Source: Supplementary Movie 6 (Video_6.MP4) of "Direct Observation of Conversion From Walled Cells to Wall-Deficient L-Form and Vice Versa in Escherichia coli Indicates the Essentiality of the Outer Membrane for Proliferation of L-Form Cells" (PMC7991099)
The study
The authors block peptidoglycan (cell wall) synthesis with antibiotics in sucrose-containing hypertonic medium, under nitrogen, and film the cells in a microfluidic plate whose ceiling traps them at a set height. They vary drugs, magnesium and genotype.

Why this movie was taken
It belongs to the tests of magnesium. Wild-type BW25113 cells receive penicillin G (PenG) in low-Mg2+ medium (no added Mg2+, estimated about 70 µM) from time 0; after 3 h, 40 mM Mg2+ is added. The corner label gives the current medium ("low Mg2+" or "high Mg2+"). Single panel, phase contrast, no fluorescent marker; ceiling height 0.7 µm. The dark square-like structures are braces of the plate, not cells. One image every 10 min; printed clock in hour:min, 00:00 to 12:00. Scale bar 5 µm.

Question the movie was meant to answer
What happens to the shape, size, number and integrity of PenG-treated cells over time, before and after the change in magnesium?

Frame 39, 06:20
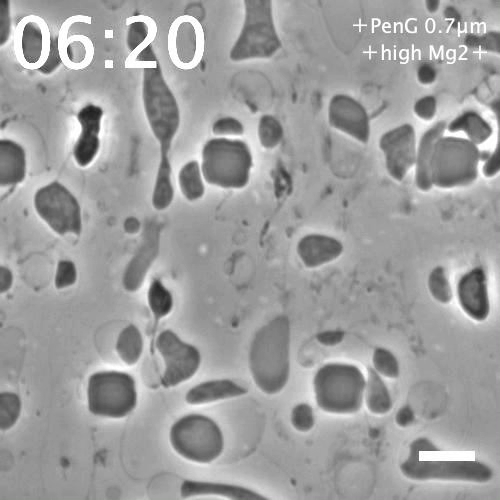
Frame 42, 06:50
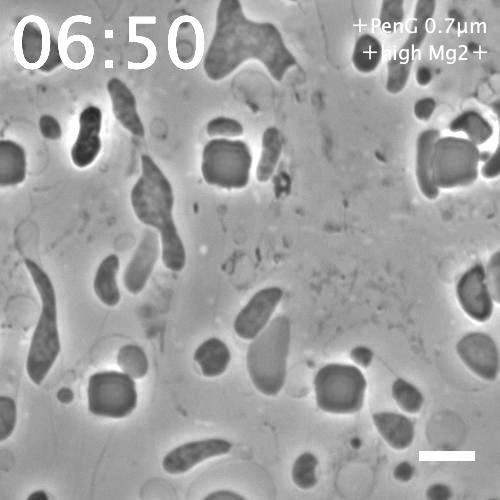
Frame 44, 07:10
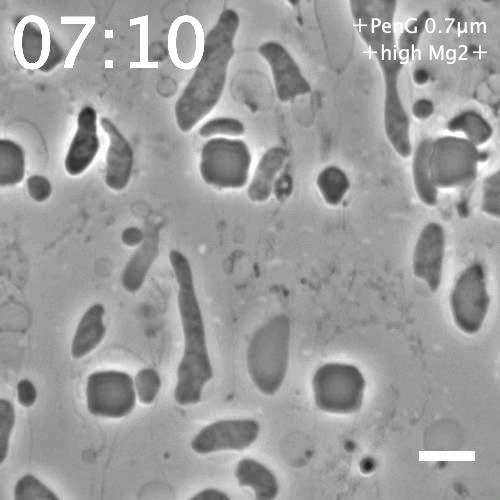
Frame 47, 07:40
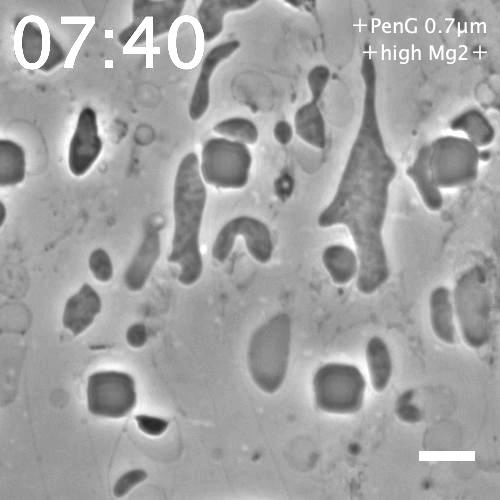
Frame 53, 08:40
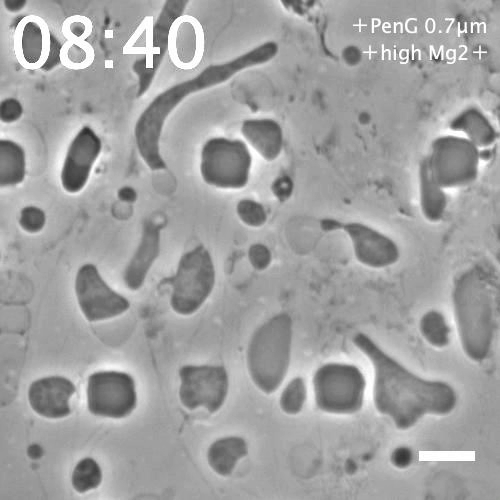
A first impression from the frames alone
One brace-sheltered cell enlarges several-fold for over five hours without visible division. Read in order, the half-moon (06:20), crescent (08:10), wedge (08:30 to 09:50), disc (10:30) and notched wedge (12:00) look like one slowly moving cell. Its projected area rises from a few square micrometres to roughly 25, by eye. Free bodies nearby stretch and part within about half an hour. If this is one lineage, growth and scission are uncoupled, and size does not set division. It also counts against the idea in the notes that contact with an obstacle promotes scission: shelter from pulling may prevent it. Alternatively, the late area gain is solute-driven swelling.

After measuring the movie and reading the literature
A parked wall-less bacterium grows without dividing
One small wall-less E. coli cell that stayed beside a post and debris grew about nine-fold in area over 5 h 40 min without a visible division, but three of three unsheltered small cells followed also grew for 2.3 to 2.8 hours undivided, so the post cannot be credited.

The test that would decide whether shelter prevents division, changing the flow or comparing division rates in many sheltered and drifting cells, cannot be run on this movie. What follows is one cell and a few comparators.

Wall-less E. coli (L-forms) are thought to divide by physical shape change rather than a regulated division machine. The first reader saw one cell at the central brace enlarging for hours and suggested that shelter from pulling prevents scission.

The observation holds for that cell. All 35 frames show one continuous body whose successive masks overlap by at least 70 %. Area rises from 2.9 to 27.1 µm2, 3.2 doublings. Integrated phase contrast rises five-fold, only 2.3 doublings, so growth is real but late area gain includes dilution or optical error. A swelling rod in the same movie keeps its contrast flat, and a ghost stays nearly constant in area.

The interpretation holds only in part. Growth without visible division and with no evident size trigger is seen. A special role for the brace is not. Three of three small cells not held by the brace also grew undivided for 2.3 to 2.8 hours, all with shorter area doubling times than the parked cell; a fourth, shorter track was no faster. Of five small bodies seen parked on a brace, one enlarged, bent round it and parted within about 50 minutes, three slid off or were lost, and only this one was followed for over five hours. It was itself off the brace for the last hour, still whole.

Nor does it count against obstacles promoting scission. It was born when a crescent draped on this brace parted at 06:10-06:20, area roughly conserved. I saw six such partings over three braces, but at least two bent bodies passed whole, and the tracked cell was itself drawn into a tailed wedge without parting. Contacts were scored by eye; whether the brace causes the parting is untested.

No match was found in four other movies sampled. In Video 2 a lodged body stayed whole without growing, and another brace-side cell thinned or parted.

The source paper does not describe this cell. Fig 4D shows the fields only. It reports large non-dividing cells under a higher ceiling, calls mechanical stress essential for proliferation, and lists a mean of 31.8 µm2 for PenG cells at 3 h. Growth with rare division set by geometry is measured in B. subtilis channels (PMC7434903). What is left as new is one measured E. coli lineage of a known behaviour.

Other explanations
Brace shelter specifically prevents division (8 %). For: the longest undivided run was mostly beside a brace. Against: of 5 small bodies seen parked as caps on a brace, only this one was followed undivided for over 5 h; 1 of 5 (lower left, frames 56-60) enlarged, bent round the brace and parted by frame 61 while parked; the other 3 slid off or were lost. 3 of 3 unsheltered small cells also stayed undivided for over 2 h, and the tracked cell was still whole after leaving the brace.
Solute or water swelling alone (3 %; late contribution likely). For: contrast rises only 2.3 doublings against 3.2 for area. Against: contrast still rises 5-fold, flat in the known sweller.
Division-defective or chromosome-damaged cell (12 %). For: large and smooth-looking late, contrast growth slows. Against: interior texture falls only from about 11-12 to 8.5. Untestable without a DNA label.
Replacement, fusion or missed fission (2 %). Against: mask overlap and no step loss; fragments under about 0.5 µm2 between frames cannot be excluded.

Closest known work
Nearest, opened: PMC7434903. B. subtilis L-forms in channels under 1 µm keep growing but rarely divide (7 divisions in 37 cells over 5 h, against 72 in 38 lineages in wider channels), attributed to surface-to-volume geometry. Same: growth without division depends on geometry. Differs: species, channel squeezing rather than parking beside a post.
Source, opened: PMC7991099. Same: E. coli growing large without dividing at 1.1 µm, and stress needed for proliferation. Differs: ceiling height rather than obstacle, no lineage.
Not opened, search openings only: PMC6463199 (giant E. coli protoplasts up to about 10 µm), PMC4244569 (L-form blebbing and tubulation), PMC10963365 (reproduction of vesicle-like Gram-positive cells set by environment).
Left as new: one measured E. coli lineage at 0.7 µm with area and contrast curves.

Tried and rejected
Overlap tracking of B failed at frame 50 (it jumped onto the tracked cell) and was replaced by hand-seeded positions; its areas in frames 49-51 (3.0, 2.6, 3.3) are unreliable in the brace halo. The large body merged with the dark rod in the masks of frames 64-67, so only 70-73 are used. C and D are slow drifters, D inside a ghost bleb, so they are 'not brace-held' rather than entirely free. The first reader's 'free bodies part within half an hour' was not counted. The right-brace crescent overlaps an out-of-focus brace and was not measured. Interior texture as a nucleoid proxy was inconclusive. The Video 1 oval could not be segmented cleanly. My earlier wording that free cells grew faster was too broad: B, C and D did (area doubling 1.05, 1.39 and 1.38 h against 1.77 h), E did not (2.05 h).

